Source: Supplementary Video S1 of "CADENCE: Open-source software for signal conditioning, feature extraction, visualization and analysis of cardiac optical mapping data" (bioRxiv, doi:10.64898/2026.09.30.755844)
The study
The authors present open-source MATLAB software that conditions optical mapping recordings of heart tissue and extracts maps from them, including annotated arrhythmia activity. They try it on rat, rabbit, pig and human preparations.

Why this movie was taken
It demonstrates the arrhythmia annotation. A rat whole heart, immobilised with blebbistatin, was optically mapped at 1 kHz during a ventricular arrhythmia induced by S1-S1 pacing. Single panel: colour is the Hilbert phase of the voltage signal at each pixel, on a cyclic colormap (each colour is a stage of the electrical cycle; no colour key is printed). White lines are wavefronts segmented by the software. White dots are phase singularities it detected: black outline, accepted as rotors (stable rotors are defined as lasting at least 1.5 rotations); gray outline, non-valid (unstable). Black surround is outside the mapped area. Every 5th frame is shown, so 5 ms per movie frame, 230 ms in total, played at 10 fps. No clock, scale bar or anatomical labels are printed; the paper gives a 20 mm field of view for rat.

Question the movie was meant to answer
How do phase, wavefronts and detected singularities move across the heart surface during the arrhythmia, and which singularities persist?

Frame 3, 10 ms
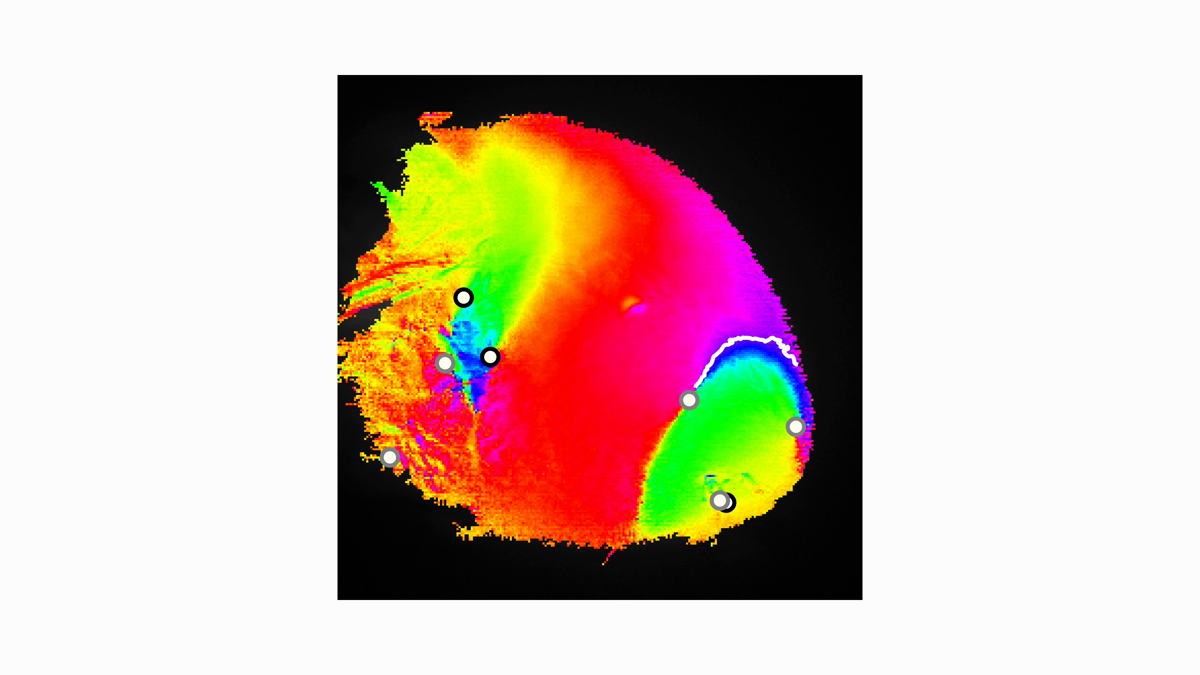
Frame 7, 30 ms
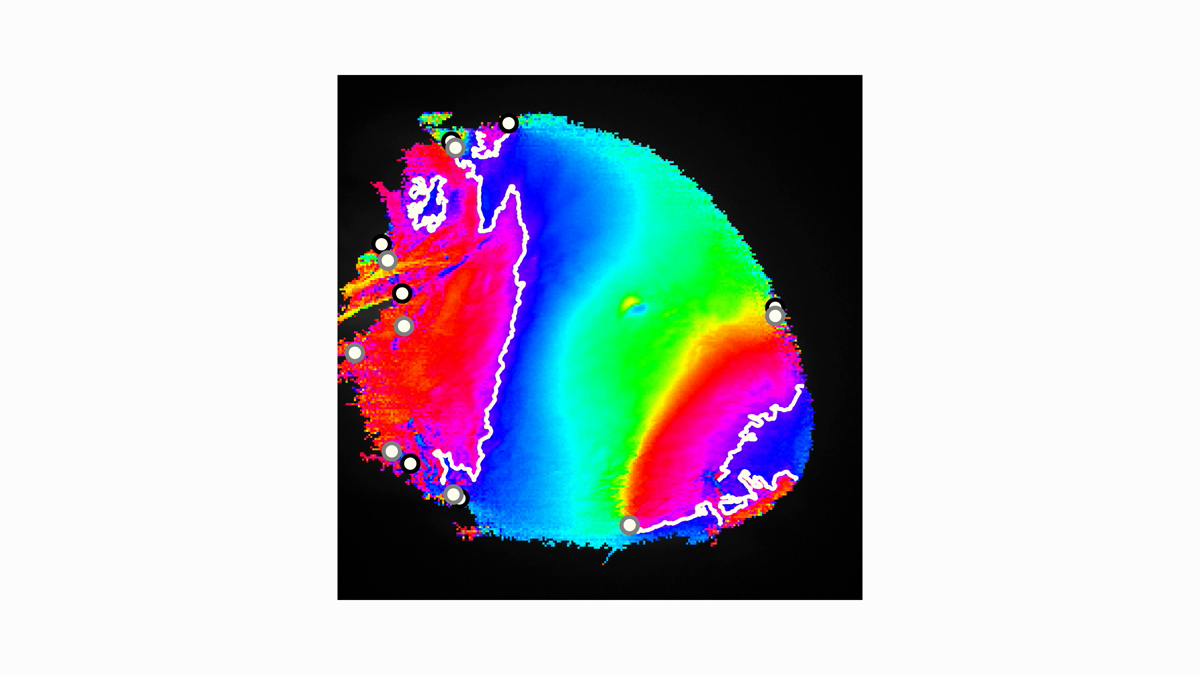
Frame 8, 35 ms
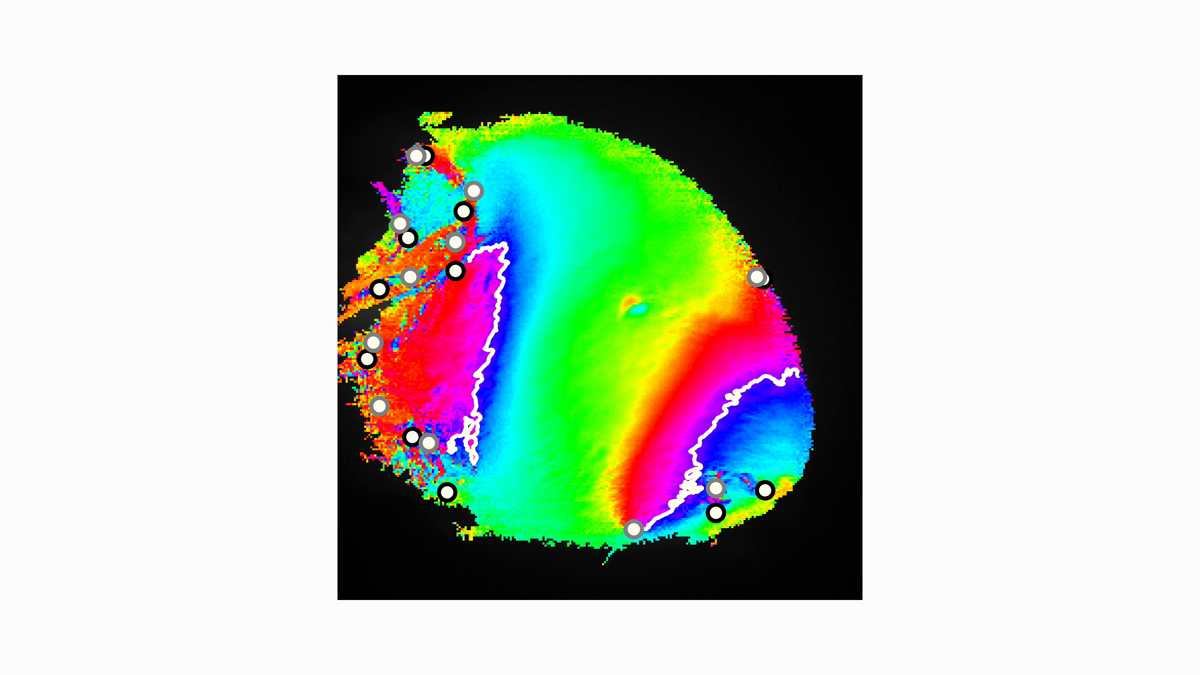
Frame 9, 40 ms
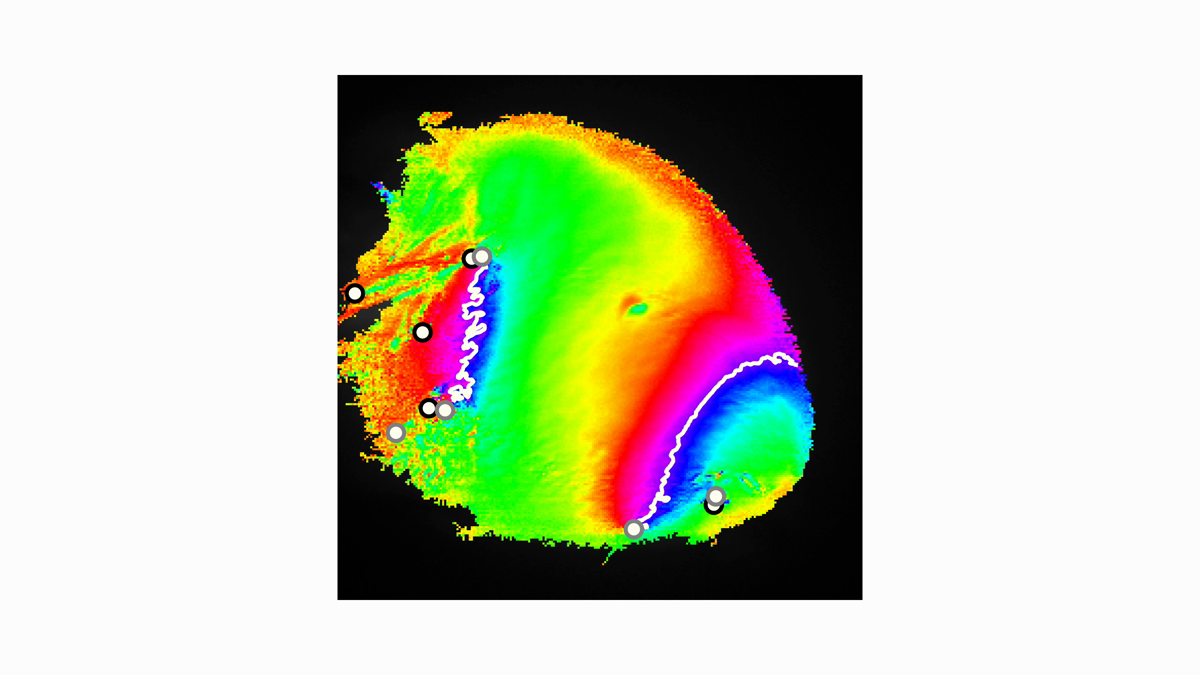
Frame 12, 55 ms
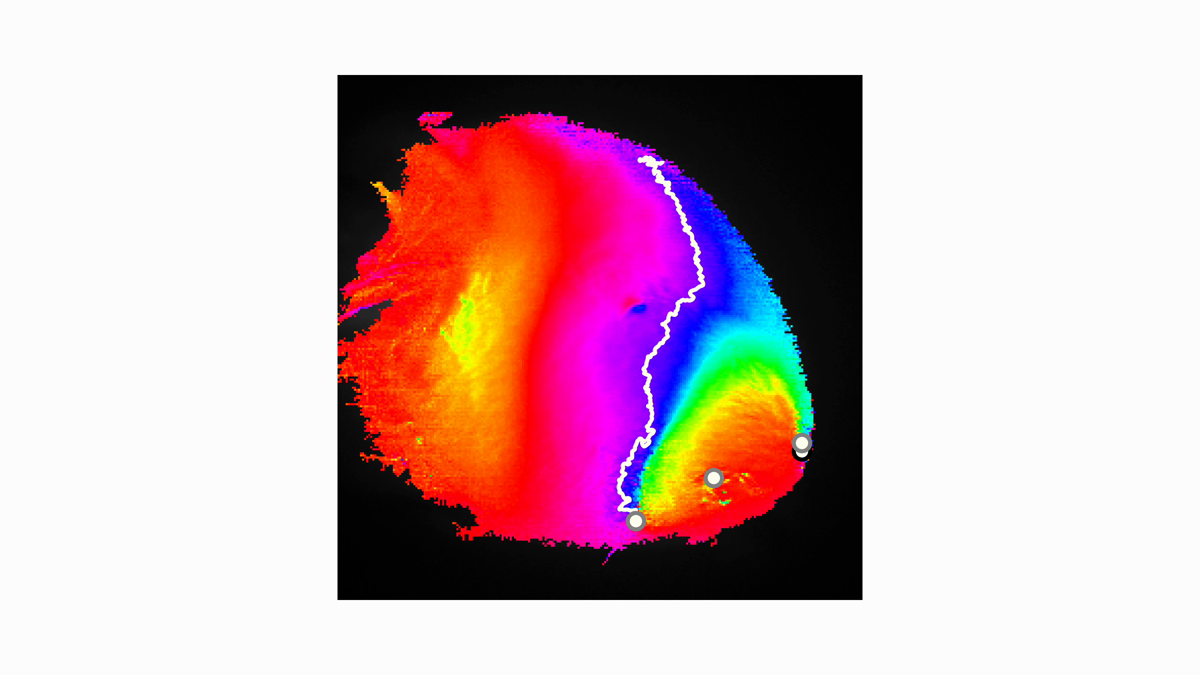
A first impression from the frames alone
The longest-lived visible pivot is mostly labelled non-valid, and validity seems to follow handedness. Seen: the counterclockwise inner pivot is traceable through about five turns with a clear full cycle of phase around it, yet most of its marks are gray. The notes find 13 of 14 cleanly readable accepted marks clockwise. Accepted and non-valid marks also often occur as close pairs, as expected for opposite topological charges. One challenge is the ragged-border end of the front at 185 ms, which should be clockwise but is gray. Inference: the outline may partly encode chirality, or trajectory linking may break when the pivot shifts several millimetres in 5 ms. Either would reverse the movie's answer about which singularities persist.

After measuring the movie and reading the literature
Movie's rotor outlines do not track rotor lifetime
In this one rat-heart arrhythmia movie the outlines said to separate lasting from short-lived rotation centres do not follow lifetime: the clearest long-lasting rotor is drawn as non-valid, although the paper's own figure shows what appears to be the same rotor as stable, and spin direction explains the outlines only in part.

The tests that would settle this, running the released code and mirroring the recording, could not be run. What follows concerns one movie of one heart.

During this rat ventricular arrhythmia a wave turns counterclockwise around a pivot on the ventricular surface. From 85 to 230 ms the pivot carries a gray, "non-valid" mark in 30 of 30 frames, with at most 2 mm of movement per 5 ms and three turns. The paper's rule accepts anything above 1.5 rotations, about 60 ms. No accepted mark is hidden beneath the gray one in 29 marks tested with a positive control. The reader's five turns include earlier jumps. Conversely, only 11 of 56 black marks in the noisy left region could belong to a 60-ms chain. In Fig. 5b, from another 40-ms window, what appears to be the same pivot is black in 5 of 5 panels. So the outline in this movie is probably not the stated stability label (about 0.85), although edge black marks do persist (14 of 15).

Does it show handedness instead? In two structures, yes: the pivot is gray and counterclockwise in 42 of 42 readable marks, the clockwise edge tip black in 14 of 16. Elsewhere, no: isolated marks split 6/5 and 5/5, and larger loops match the count of black minus gray in 36 of 87, near the 39% expected by chance. Three lone clockwise marks are gray, among them the 185-ms one the reader flagged; for two of them no black mark is near enough for thinning to have hidden it.

Spacing points to two separately thinned classes. All 112 close pairs are one black and one gray (57 expected), and marks of one colour are never nearer than 2.03 mm, in either colour. Thinning each charge sign and colouring by sign would do this, as a synthetic recording shows, since noise makes opposite-charge pairs. But 34 of 103 readable close or overlapping pairs have non-zero net winding, and thinning within some other two classes would give the same limit.

I therefore give about 0.5 to "mainly charge sign", 0.3 to another pair of separately thinned classes and 0.1 to broken linking. The plotted variable itself is untested.

The biology is ordinary: a drifting rotor, an opposite-handed tip at the edge and noise singularities of a kind already described (PMC13705599). What remains is a likely annotation artefact: this movie should not be used to judge which singularities persist until the code is checked.

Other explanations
1. Two classes of some other kind (for example separately processed accepted and rejected sets), each thinned to about 2 mm, colour not tied to sign. For: gives the same-colour limit and permits the gray +1 marks and the null result outside pivot and edge. Against: does not by itself explain 42/42 and 14/16 in the two clear structures, though these are only two tracks. About 0.3.

2. Outline is true stability and linking broke when the pivot jumped (the reader's second option). Against: in frames 18-47 no 5-ms step exceeds 1.97 mm, and the stated linker works at 1 kHz with 1-mm gating, prediction and look-ahead. For: the earlier pivot does jump to the border, and I could not see 1-kHz steps. About 0.1.

3. The pivot is accepted but its black mark is hidden under a gray duplicate. Against: no dark fringe in 29 pivot marks, while a simulated hidden black is caught at 99% of angles; black peeks out only at frames 1, 41, 47. About 0.03.

4. Chance or decoding error. Against: 112 of 112 pairs against about 57 expected. About 0.02.

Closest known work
Nearest: PMC13705599 (passages opened): conventional phase-singularity detection on optical maps, including rat ventricular fibrillation, gives false positives of both signs at conduction block and violates the index theorem in most frames. Same: spurious marks of both signs around real rotation. What is left as new: only that this movie's stability outline disagrees with lifetime and with its own Fig. 5.

PMC13691983, the source preprint (read under its DOI): states the stability rule; the conflict is not noted in passages read.

PMC11508746 (passages opened): human optical maps; real rotors fragment into short paths at low resolution. Differs: fragmentation from resolution, not from labelling.

PMC9486478 (passages opened): sampling bias in rotor lifetimes; not labelling.

PMC12665521, PMC12575307 (openings only, not opened): reentries come in opposite pairs.

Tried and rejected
Winding against outline over all isolated marks: strong overall, gone without the two big structures.
Larger loops, net winding against black minus gray: matches with pivot or edge (50 of 58), fails elsewhere (36 of 87).
Hidden black mark under gray: rejected with a simulated positive control.
One-to-one gap-tolerant linking: 2 black tracks reach 60 ms (28 of 168 marks), against 6 gray tracks (101 of 290); truncated at the movie's ends.
Repeated frames: none, all 47 hashes differ.
The synthetic control assumes per-sign thinning; it shows consistency and does not test thinning within other classes.
Not run: mirrored movie, released code.

